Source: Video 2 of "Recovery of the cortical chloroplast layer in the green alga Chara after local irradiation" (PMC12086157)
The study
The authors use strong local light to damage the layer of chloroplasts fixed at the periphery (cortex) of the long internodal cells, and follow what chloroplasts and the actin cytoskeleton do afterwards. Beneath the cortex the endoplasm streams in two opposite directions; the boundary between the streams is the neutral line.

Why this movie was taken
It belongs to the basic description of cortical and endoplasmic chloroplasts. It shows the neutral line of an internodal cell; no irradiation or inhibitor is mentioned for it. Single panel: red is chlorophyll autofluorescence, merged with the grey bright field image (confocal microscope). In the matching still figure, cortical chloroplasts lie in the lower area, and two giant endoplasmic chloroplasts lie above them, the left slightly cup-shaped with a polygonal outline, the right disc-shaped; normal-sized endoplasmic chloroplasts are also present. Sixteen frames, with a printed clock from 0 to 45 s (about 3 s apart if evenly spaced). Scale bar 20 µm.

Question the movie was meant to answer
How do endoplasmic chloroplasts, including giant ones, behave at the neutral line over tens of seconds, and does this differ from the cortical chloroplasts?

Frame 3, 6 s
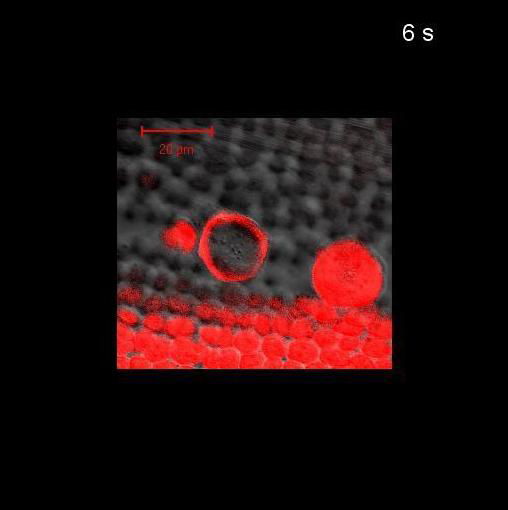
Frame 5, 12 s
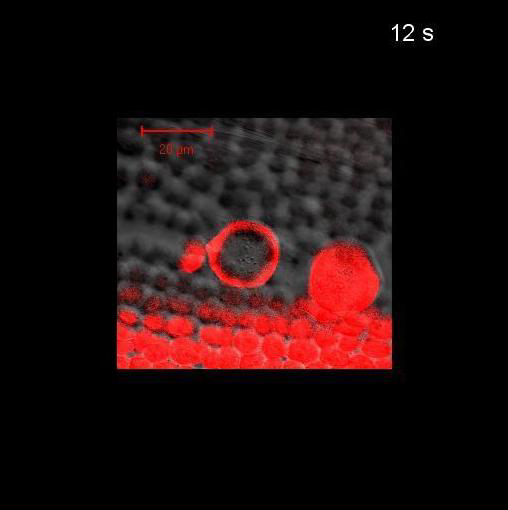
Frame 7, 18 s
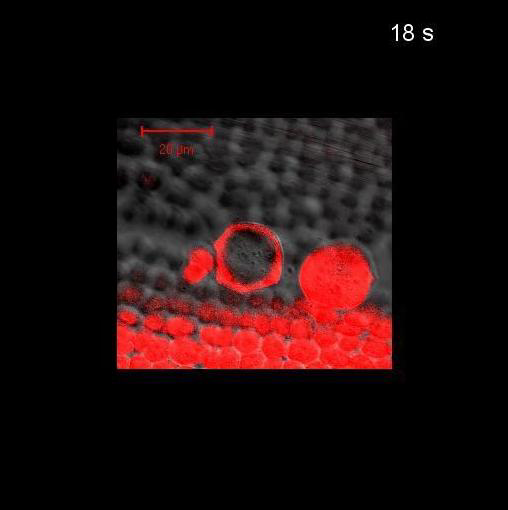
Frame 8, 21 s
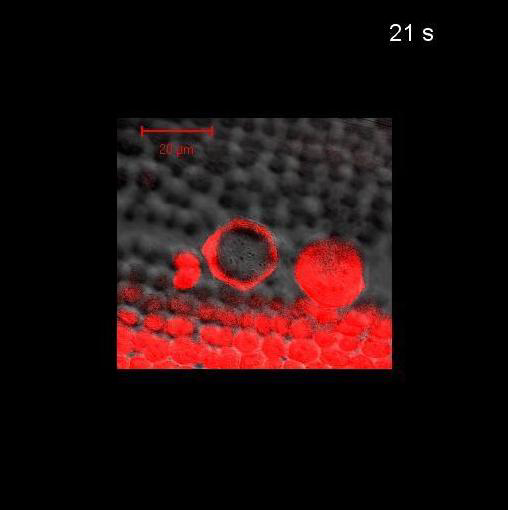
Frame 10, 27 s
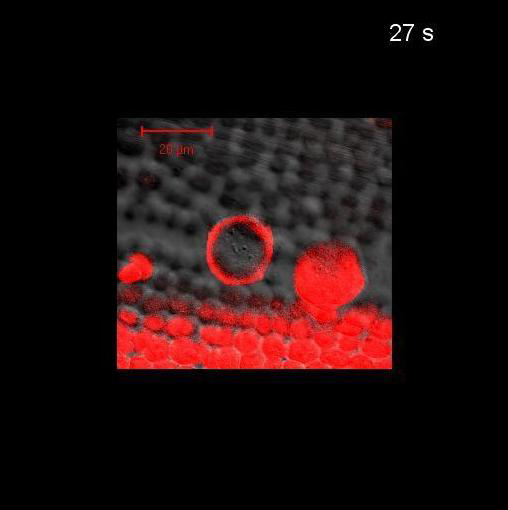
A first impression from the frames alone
The small pair makes a U-turn in front of the cup, crossing between the streams and leaving the way it came. Seen: on the far side the pair advances toward the cup (6 s), crosses the neutral line beside it (9-12 s), follows briefly, then reverses and leaves along the near side at increasing speed (21-30 s). The path is a hairpin with about 10 µm of cross-line travel. The notes describe its parts and attribute escape to position; they do not explain what moved the pair across the line, where purely parallel streams have no cross-flow. Inference: a giant may deflect small organelles between streams, so it could exchange endoplasm across the neutral line. The disc's later approach, crossing and retreat looks like the mirror image, hence a possible common mechanism.

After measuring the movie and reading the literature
Small chloroplast cluster doubles back beside a giant
In one event in one Chara cell, a small group of chloroplasts lying on the boundary between two opposite streams came up against a giant chloroplast, slid sideways by about 7 µm while beside it (12 µm in all), and then left the way it came; what moved it sideways is not known.

The decisive test, many small bodies followed with and without a giant nearby, cannot be run on these files. What follows rests on one event in one cell, and its cause is untested.

In a Chara internodal cell, two streams of endoplasm run side by side in opposite directions, and large organelles can linger on the neutral line between them. The first reader saw a small chloroplast group approach a cup-shaped giant, cross the line and leave the way it came, and asked whether giants exchange material between the streams.

The turn is real. The background is steady to half a pixel. Along the chloroplast files the body advances about 9 µm, turns at 18 s, and returns about 16 µm by 27 s, speeding up to about 3 µm/s. It shifts about 12 µm across the files.

The description needs correcting. The files near the line slope by 11-17° in the image. Once this is allowed for, the 9 µm wide body starts within 1-3 µm of the cup's centre line, which coincides with the chloroplast-free band. It starts on the line, not well inside the far stream. The disc, offered as a mirror image, only wanders by about 4 µm.

What moved the body sideways? From 6 to 18 s it stays near contact with the cup while sliding about 7 µm across the files. This fits a nudge by the giant and then capture by the near stream. A 2D flow sketch shows that a held obstacle between opposed streams can turn particles back. But the sketch predicts a symmetric turn and a more distant approach than seen, and the body kept creeping along with the cup while already on the near side. Contact, tethering, the cup's own 4 µm shifts or a change of depth must contribute; the body does brighten as it moves.

Two rivals stay open. In Video 1 a clump on the neutral line reverses before any giant comes near, so reversal alone needs no giant, although that clump shifts only about 4 µm across. The authors also state that chloroplasts in this movie rotate actively by actin rings, and they show a ring touching actin bundles. The cup's rotation is not resolved at 3 s spacing, so motor-driven motion is not excluded.

In the passages and figures I read, the paper uses this movie only for rotation, and describes flow U-turns only in irradiated windows. The hairpin is unreported there, but it is one mechanically unsurprising event, and exchange between streams is not shown.

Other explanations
(a) Ordinary wandering at the neutral line, giant incidental (about 20%). FOR: in Video 1 a clump (1 of 1 followed) drifts about 17 µm one way in 3.6 s and then about 36 µm back, starting at 4.2-5.4 s, before a passing giant appears in the crop at 6.0 s (scale). AGAINST: it shifts only about 4 µm across the line, against 12 µm here.
(b) Motor-driven or tethered motion through actin rings (about 25%). FOR: the paper says chloroplasts in this movie rotate actively by actin rings; Figure 4J shows a ring touching subcortical bundles; the body shifts with the cup at 6-18 s, even against the near stream. AGAINST: no actin label in this movie; the cup's rotation is aliased at 3 s, so this is untested and not excluded.
(c) Depth change or a switch of object between frames (about 5%). FOR: brightness and shape change. AGAINST: continuous positions, no second candidate.
Camera drift or repeated frames are excluded.

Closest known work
Nearest opened: PMC12086157 (source, passages and five figures). Same: this cell, rotation, anchoring at the neutral line, and U-turns of flow in irradiated windows. Different: no small organelle turned back beside a giant in an untreated cell. Left as new: this single track.
PMC4590424 (opened by passages): Chara streaming review; neutral lines, secondary circulation in the vacuole, low-Reynolds mixing; no organelle-scale exchange at the line in those passages.
PMC4690613 (opened by passages): beads show velocity gradients in Nitella cytosol; not about large organelles as obstacles.
PMC3953408 (abstract opening only): mitochondria turning round on circular actin bundles in root hairs; a U-turn on tracks in another cell type.
Leads from memory, not opened and not returned by my searches: swapping trajectories of particles in confined shear flow (Zurita-Gotor and colleagues 2007); Wasteneys 1996 on actin rings.

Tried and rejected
Disc as mirror-image event: rejected after tilt correction. Cup rotation by outline correlation, to separate active from shear-driven turning: ambiguous at 3 s sampling. Purely passive Stokes hairpin: right sense of turn, but fails on exit offset and closeness of approach. Video 1 clump as control: reverses along the line without a giant, but hardly crosses it. Video 6: four sample frames viewed; time step and magnification unsuited to tracking small bodies.

